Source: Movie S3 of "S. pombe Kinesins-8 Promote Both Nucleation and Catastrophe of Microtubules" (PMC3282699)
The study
The authors study two motor proteins of the fission yeast Schizosaccharomyces pombe, Klp5 and Klp6, with purified proteins in vitro and by filming microtubules in living cells with or without the klp5 or klp6 gene.

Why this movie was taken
It is the wild-type reference for matching movies of the deletion strains; both motors are present here. Cells carry GFP fused to α2 tubulin (atb2), so microtubules appear as bright lines in greyscale, over a dimmer glow in the cell body. Widefield fluorescence at 25°C; according to the methods, each time point is a maximum projection of 8 planes 0.6 µm apart, and images were deconvolved. Single panel, one frame every 4 s, clock printed from 0 to 200 s. Pixel size 0.107 µm, so the field is about 27 µm wide; the length of the white scale bar is not stated (about 5 µm judging from the pixel size).

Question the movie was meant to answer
How do microtubules in wild-type cells behave over time, and what do their tips do at the cell ends?

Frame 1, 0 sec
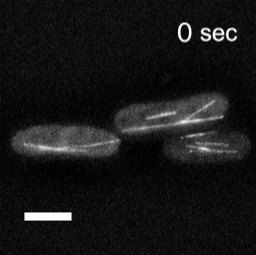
These three fission yeast cells are in interphase, when microtubules run along the long axis as a few bundles and no short, bright spindle bar is present. GFP-α2-tubulin marks the polymer as lines, and the dimmer glow is probably mostly unassembled tubulin, the pool for growth. From other work, each bundle is built around an antiparallel overlap near the nucleus, with minus ends held in the middle and dynamic plus ends pointing at both cell ends. Plus ends grow out, pause at the tip, then undergo catastrophe and shrink back; this centres the nucleus and delivers polarity factors to the growing ends. Klp5 and Klp6 are thought to walk to plus ends and help trigger that catastrophe, so this wild type shows how long tips normally dwell before letting go.

Plus ends are now at different stages. In the upper cell one bundle spans nearly the full length, its tips close to both ends, while a second microtubule diverges toward the same end and a short bundle lies mid-cell. The left cell's bundle bows along one side; one tip is already at the cortex, the other stops about 1.4 µm short. The smaller cell holds several shorter microtubules. Brighter central stretches are probably overlaps. A still cannot tell growing tips from shrinking ones.

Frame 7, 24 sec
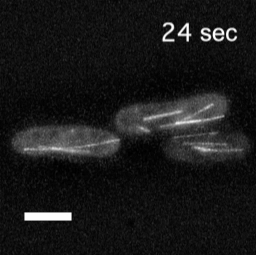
In the upper cell, one plus end has undergone catastrophe near the cell end. From the first seconds its microtubule depolymerises inward, losing about 4 µm in 24 s (roughly 10 µm/min), while the bundle's opposite tip stays put at the other end. The two halves therefore switch independently, as expected if each has its own plus end. The shrinking end passes a short, bright stretch and leaves it behind as a separate piece that tilts. This is probably a short microtubule or small bundle riding on the long one, since that stretch was already brighter at 0 s, though breakage is possible; the "one bundle" I described was then composite.

The left cell also loses a tip: the one short of the cell end shrinks about 1.3 µm by 12 s (6–7 µm/min), while a second microtubule beside it grows toward the same end. Its other tip holds the cortex. One bundle can thus keep exploring an end as its microtubules take turns.

Growth is slower: the upper cell's mid-cell bundle lengthens at both ends, and in the smaller cell two tips advance 0.7–0.9 µm, about 2 µm/min. Klp5/Klp6 may have promoted the catastrophes, but they are unlabelled here.

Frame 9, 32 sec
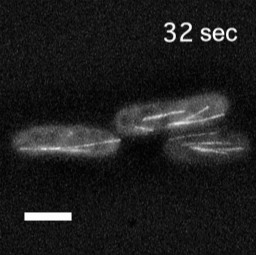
In the upper cell, the catastrophe is reaching the overlap. The shrinking tip retreats only another 0.7 µm (about 5 µm/min, half its earlier pace) and now meets the bright part of the bundle. Crosslinkers or a neighbouring microtubule there may be slowing it, since in other work such overlaps often stop shrinkage and rescue regrowth, but no regrowth is visible yet. The diverging microtubule also withdraws about 0.6 µm, steadily, from a point short of the cell end. It is probably depolymerising, though sliding is possible.

The piece left behind lengthens from about 1.3 to 2 µm, apparently at both ends. It is therefore live polymer, possibly a small antiparallel bundle, rather than an inert remnant.

Growth continues elsewhere: one tip in the left cell advances 0.5 µm toward its end while the opposite tip stays at the other. In the smaller cell a microtubule appears alongside the lower bundle too quickly for growth at these rates, so it probably splayed from its partner.

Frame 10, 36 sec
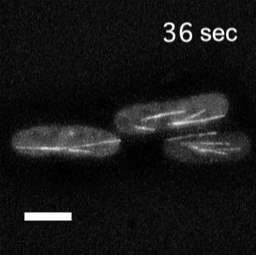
Shrinkage has stalled at the overlap in the upper cell. The end that was losing polymer holds its place at the edge of the bright stretch over these 4 s, which supports the idea that the overlap resists depolymerisation. With no regrowth, this is a pause, not yet a rescue. The bundle's opposite tip still sits at the other cell end, so it has dwelt there for at least 36 s.

The diverging microtubule withdraws another 0.4 µm (about 6 µm/min), while the point where it leaves the bundle barely moves. That favours depolymerisation from its plus end over sliding.

In the left cell, the tip near the far end advances about 0.4 µm toward the cortex, fast for growth here, so faint end signal may exaggerate it. In the smaller cell, the longest tip retreats about 0.3 µm and dims, possibly an early catastrophe just short of the cell end, but one interval cannot settle it. The splayed microtubule persists beside its partner.

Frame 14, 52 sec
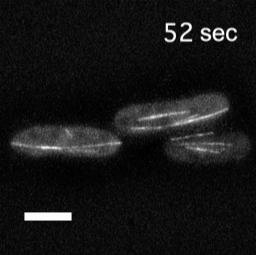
Both tips of the left cell's bundle have now reached the cortex. One has grown about 0.7 µm (2–3 µm/min) into the cell end and the other is still dwelling, so the bundle spans the cell. In the upper cell, the long-dwelling tip is still polymerising or being pushed outward: it slides roughly 0.8 µm along the curved cortex as its bundle bends, and has not let go after 52 s.

The stalled opposite end shows no clear rescue. The separated piece instead grows from about 2 to over 3 µm, mostly toward that end, and realigns with it. The diverging microtubule shortens until about 44 s, then slows and lies closer to the bundle, perhaps zippered by crosslinkers.

The smaller cell's longest microtubule has undergone catastrophe, retreating over 1 µm. It began 0.6–1 µm from the visible edge, inside the last 1.1 µm where most wild-type shrinkage begins in other work (PMC6216294), so this does not show that end contact is dispensable. Its splayed partner later shortens too.

In the left cell, a spot becomes a pivoting rod about 1 µm long: probably a short, poorly anchored microtubule, either newly nucleated or rotating into view.

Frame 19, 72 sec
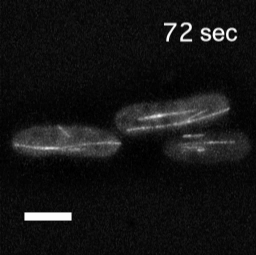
The smaller cell is losing polymer while the upper cell regains it, so the switch between growth and shrinkage belongs to individual microtubules, not the whole cell. In the smaller cell, both strands of the lower bundle collapse by 60 s to a bright stub with a faint remnant; the shrinking tip I followed is consumed in this collapse, with no rescue before the stub. The upper microtubule halves, from about 4.5 to 2.2 µm, first from one end, then from the other. It is therefore probably an antiparallel bundle reduced towards its overlap. The middle microtubule instead keeps growing, gaining about 0.4 µm by 64 s, and is now the cell's longest.

In the upper cell, the gap closes by about 56 s; rescue from the overlap or growth of the separated piece could explain it. The diverging microtubule regrows about 1 µm (3 µm/min), and the long-dwelling tip has held for 72 s.

In the left cell, the second microtubule shrinks after 64 s, starting about 2.5 µm short of the cell end, so catastrophe does not require end contact. One cortical tip lets go after 68 s, retreating about 0.4 µm in the last interval and ending a dwell of roughly 16–20 s. The pivoting rod lengthens to about 1.6 µm and reaches the side cortex.

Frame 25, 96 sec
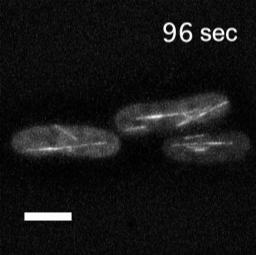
Both ends of the left cell's bundle have now undergone catastrophe after dwelling at the cortex. The tip that arrived near 52 s shrinks about 1.8 µm by 84 s (8–9 µm/min), stops near the bright overlap, then perhaps regains a little, suggesting rescue. The other has been at its cell end since the first frame and lets go only after about 84 s; it is still shrinking at about 7 µm/min. Dwells at opposite ends of one bundle thus differ at least fourfold. Klp5/Klp6 would fit such end-linked catastrophes, but they are unlabelled.

In the upper cell, the rejoined bundle separates at 80–84 s. The piece near the cell end then shortens from its inner end, from about 3.8 to 2.2 µm, while its outer end stays put. An inward-facing plus end is likely, favouring growth of that piece as what closed the gap, though minus-end loss after breakage is possible. The freed bundle swings, its opposite tip sliding 0.7 µm along the cortex without letting go in 96 s. A short strand appears between it and the mid-cell bundle by 80 s, perhaps a new microtubule.

Elsewhere, the left cell's rod grows to 2.8 µm, and the smaller cell's longest microtubule extends from its inner end while its bright stub regrows.

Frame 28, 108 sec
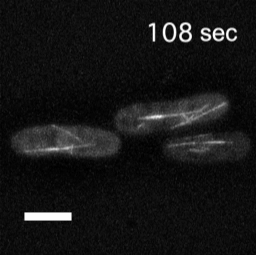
The upper cell's separated piece now loses polymer from its outer end as well. Its inner end stops shrinking by about 100 s, then the outer end retreats about 1.4 µm (7 µm/min), leaving roughly 0.9 µm. Rapid shrinkage from each end in turn supports a small antiparallel bundle with two plus ends, though minus-end loss is not excluded.

The freed bundle regrows toward the vacated end, its inner tip advancing about 0.7 µm (3–4 µm/min). As its opposite tip has barely moved after 108 s at the cortex, polymerisation explains this better than sliding.

In the left cell, one bundle tip keeps shrinking (another 1.1 µm, 5–6 µm/min) while the other regains about 0.4 µm, strengthening the case for rescue. The rod grows to about 3.6 µm and bends at the side cortex, as a polymerising tip would when deflected.

The smaller cell is regaining polymer: the longest microtubule extends about 0.4 µm, and the upper microtubule and stub also lengthen, so both retained ends able to regrow.

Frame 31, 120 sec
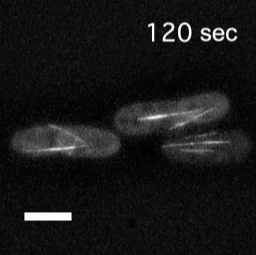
The freed bundle's long-dwelling tip in the upper cell finally undergoes catastrophe after at least 108 s at the cortex. It withdraws about 1.5 µm by 120 s (7 µm/min on average), accelerating as it leaves, while its inner end stays nearly still: depolymerisation from one plus end. The neighbouring mid-cell bundle holds one end, and its faint opposite end shortens slightly. The separated piece shrinks to a spot by 112 s and is gone by 116 s, so no stable overlap or minus-end cap preserved a lasting seed there.

In the left cell, the rod grows about 0.9 µm from its inner end and meets the bundle arm, which is still shrinking more slowly. A short oblique strand, seen first as a spur on the bundle's cortical side, now crosses the bundle and runs up to the rod by 116 s, probably a separate microtubule.

The smaller cell keeps gaining polymer: its longest microtubule reaches one cell end by 116 s and begins to dwell, and the stub lengthens from 2 to 3.5 µm at both ends. That supports a rescued antiparallel bundle with outward plus ends.

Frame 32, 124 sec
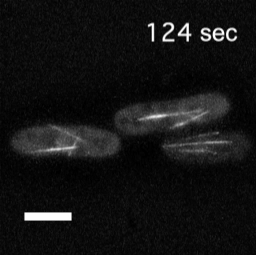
The catastrophe in the upper cell continues: the plus end that left the cortex loses about another 0.6 µm in 4 s (roughly 9 µm/min). The other end of the freed bundle barely moves, so this is depolymerisation from one tip rather than sliding. The neighbouring mid-cell bundle keeps both ends nearly fixed, so the two bundles switch independently.

In the left cell, the bundle arm that met the rod has almost gone. The bundle now ends about 1 µm further back, which is fast for one interval here, so the faint arm may also have tilted out of focus. The oblique strand between bundle and rod stays. It already lay beside the arm at 116–120 s, so it is neither a remnant of the arm nor its deflected tip, and a separate short microtubule crossing the bundle fits better. The bundle's opposite end also dims and retreats about 0.6 µm or more, perhaps ending its earlier regrowth.

In the smaller cell, the longest and upper microtubules each gain about 0.3 µm at the tips facing the far cell end, continuing growth, while the longest one's other tip holds its cell end.

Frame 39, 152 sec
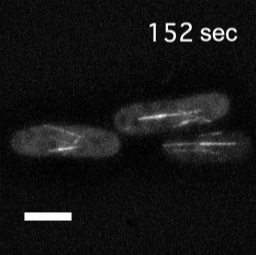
The left cell's bundle has been cut back towards its overlap. The opposite tip, which I read as rescued, loses about 1.4 µm by 136 s (7 µm/min), then slows close to a bright stretch about 3 µm long. The inner end barely moves, so depolymerisation is at one tip, and any rescue was brief. The oblique strand to the rod persists: at 140–144 s it reaches just past the rod, while its spur still shows beyond the bundle on the other side, so one short microtubule probably crosses both.

In the upper cell, the lower bundle's catastrophe ends by 132–136 s, well before the bundle is consumed. An arm then extends about 1 µm by 152 s (4 µm/min), now bending toward the side cortex. Rescue is possible, but the short strand seen between the two bundles since 80 s joins this arm to the mid-cell bundle, so it may be a different microtubule. The mid-cell bundle keeps both tips nearly fixed short of the cell ends, so pausing does not require the cortex.

In the smaller cell, the longest microtubule still dwells at one cell end, gains about 0.5 µm at the other tip and brightens mid-length, perhaps through bundling, while the faint upper one shortens by 1–2 µm from its inner end.

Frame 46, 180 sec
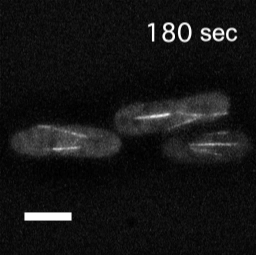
The upper cell shows both phases at once: one bundle is cut back to its overlap while a neighbouring microtubule grows to the cell end. The mid-cell bundle, paused since about 124 s, loses about 3 µm by 168–172 s (roughly 10 µm/min) from a tip nearly 3 µm short of the cell end, then stops at its bright stretch. This exposes the inner end of the strand carrying the arm, so the arm is a separate microtubule crossing the lower bundle, not a rescued tip. Its outer tip grows about 1.8 µm (4 µm/min) to the cell end, and the lower bundle lengthens at both ends.

In the smaller cell, the longest microtubule undergoes catastrophe after about 156 s, having dwelt at the cell end for roughly 40 s, and loses 2.9 µm (7 µm/min); its other tip holds. The lower microtubule's tip facing the same end shrinks too, by about 2 µm. Klp5/Klp6 could contribute, though this movie cannot show it.

In the left cell, the oblique strand fades by 172 s and is faint again by 180 s, so it probably tilts or drifts out of focus. The bundle's cut-back end creeps out about 0.5 µm by 172 s, possible rescue at the overlap. The rod lengthens at both ends to about 5 µm; two growing ends suggest an antiparallel bundle.

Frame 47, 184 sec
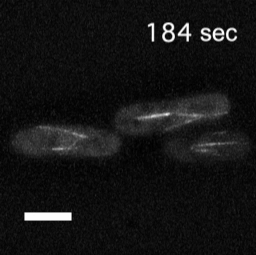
In the left cell, part of the lower bundle's inner half has probably swung or tilted away. That half dims more than the rest, leaving a shorter bright stretch, while the oblique strand between bundle and rod, about 1.4 µm long and already faint at 180 s, sharpens and now meets the bundle further along. Growth at the rates seen here could not draw such a strand in one interval, so existing polymer that pivoted or came into focus is likelier than new. A weakly crosslinked bundle arm may have splayed into it, or a separate microtubule may simply lie across the bundle there. The whole cell is dimmer in this frame, so focus contributes.

In the upper cell, the bundle cut back to its bright overlap holds nearly steady, with no rescue yet. The arm's tip stays at the cell end, beginning a dwell, while the lower bundle's opposite end gains about 0.4 µm, continuing growth.

In the smaller cell, the longest microtubule's shrinking end retreats by roughly another 0.6 µm, so its catastrophe continues. All its microtubules dim together, probably from focus, so apparent changes at their faint tips are uncertain.

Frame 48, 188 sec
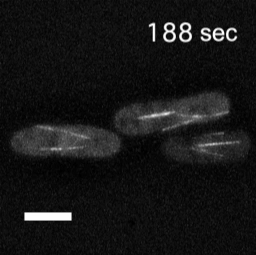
In the left cell, the lower bundle's inner half is visible again as a straight, fainter arm about 2.5 µm long running from the bright stretch toward the far end, and the oblique strand has faded close to background. The arm is not new growth: polymer already filled most of this stretch at 180 s, and 2.5 µm in 4 s would need nearly 40 µm/min. A flexible, weakly crosslinked microtubule moving back into line could explain it, as could the return of focus. The arm is only about half as bright as that stretch was at 180 s, so one of its microtubules may have been lost. The rod meanwhile lengthens by 0.2–0.4 µm at each end.

In the upper cell, the cut-back bundle extends about 0.2–0.5 µm from the end that shrank, while its opposite end holds. This may be the start of rescue at the overlap, but one interval is not enough. The lower bundle's tip gains another 0.3 µm, and the arm's tip continues its dwell at the cell end.

In the smaller cell, the longest microtubule's shrinking end has nearly stopped beside the neighbouring lower microtubule, without regrowth. The microtubules sharpen again, supporting focus as the cause of the earlier dimming.

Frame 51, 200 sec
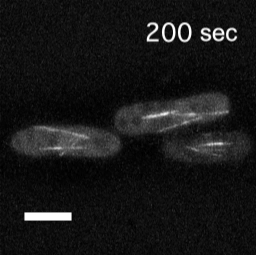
The smaller cell is losing polymer again, now from a tip that had held steady. The longest microtubule's outer end retreats 0.8–1 µm by 196 s, mostly in the first 4 s. It starts about 1 µm from the cortex, near the edge of the end zone, so whether contact mattered is unclear. The upper microtubule shortens from its outer end and has nearly vanished by 200 s, probably depolymerising, although focus may contribute. The lower microtubule extends about 0.6 µm toward the opposite end (3 µm/min).

In the upper cell, the arm's tip has dwelt at the cell end for about 20 s while its shaft straightens away from the lower bundle, confirming that they are separate. The lower bundle's outer end grows about 0.5 µm. The rescue I suspected at 188 s remains unconfirmed: that end gains at most 0.3 µm while the other loses 0.4 µm, so sliding is possible.

In the left cell, the rod reaches about 6 µm. The lower bundle's outer end now lies more than 1 µm beyond its shortest extent near 144 s, so polymer has regrown from the overlap. Across the movie, dwells at cell ends ranged from under 20 s to over 100 s.

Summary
Interphase fission yeast keep a few microtubule bundles along the cell axis. In other work these are antiparallel, with plus ends facing the cell ends; the movie fits that layout but does not mark polarity. Individual tips grow at about 2–4 µm/min, pause, then shrink at roughly 5–12 µm/min, while their neighbours do something else; published wild-type means are 3.5 and 12.2 µm/min (PMC4154295). In the upper cell, one tip collapsed from 0 to 24 s and stalled at a bright, probable overlap by 36 s. Another held the cell end until after 108 s, then let go. The left cell's bundle spanned the cell at 52 s but lost both end contacts by 96 s, was cut back to a bright stretch by 144–152 s, then regrew about 1 µm from it. A new rod in that cell grew to about 6 µm by 200 s. The smaller cell lost polymer by 72 s, regained it by 120 s, then lost it again. The arrays were rebuilt piecemeal, and no cell switched its microtubules all at once.

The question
The movie answers this partly. Wild-type tips that reach a cell end usually stop there, dwell, and then undergo catastrophe without curling far around the end. Dwells varied widely: in the left cell about 16–20 s for one tip (52 to about 70 s) and at least 84 s for the other, about 40 s in the smaller cell (116–156 s), and at least 108 s in the upper cell. Another upper-cell tip was still dwelling at 200 s, about 20 s after arrival. Published wild-type dwell is 0.9 ± 0.4 min (PMC4154295). Contact is not required: a left-cell microtubule shrank from about 2.5 µm short after 64 s, and the upper cell's mid-cell bundle from nearly 3 µm short after 152 s. Three cells give too few complete dwells for a typical duration. In the matching deletion movies, bundles hook around a cell end (klp5) or buckle between both ends (klp6), which these cells do not do. Klp5 and Klp6 are unlabelled here, so their part rests on that comparison.

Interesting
First, shrinkage often stopped at bright stretches (upper cell at 36 and 168–180 s, left cell at about 144–152 s). In other work Ase1 brings the rescue factor CLASP to such overlaps (PMC4618306). I am fairly confident of the stalls and, in the left cell, of slow regrowth afterwards; the upper cell's rescue is unproven, and one separated piece vanished by 116 s. Imaging tagged Ase1 and CLASP with tubulin would test this.

Second, the left cell's rod grew from a spot seen from about 20 s, was a short rod by 40 s, and lengthened at both ends later. It could be a new antiparallel bundle formed away from the existing one. Confidence is moderate, since it may have rotated into view. Labelling Mto1 or γ-tubulin and an end-binding protein would show its origin and polarity.

Third, the upper cell's dwelling tip slid along the cortex between 36 and 96 s while still in contact. Dwelling may therefore not mean fixed anchoring, and bundle bending may push the tip sideways. The movement is clear, its cause uncertain. Bleached marks on the lattice, with tagged Tea1, could separate growth from sliding.

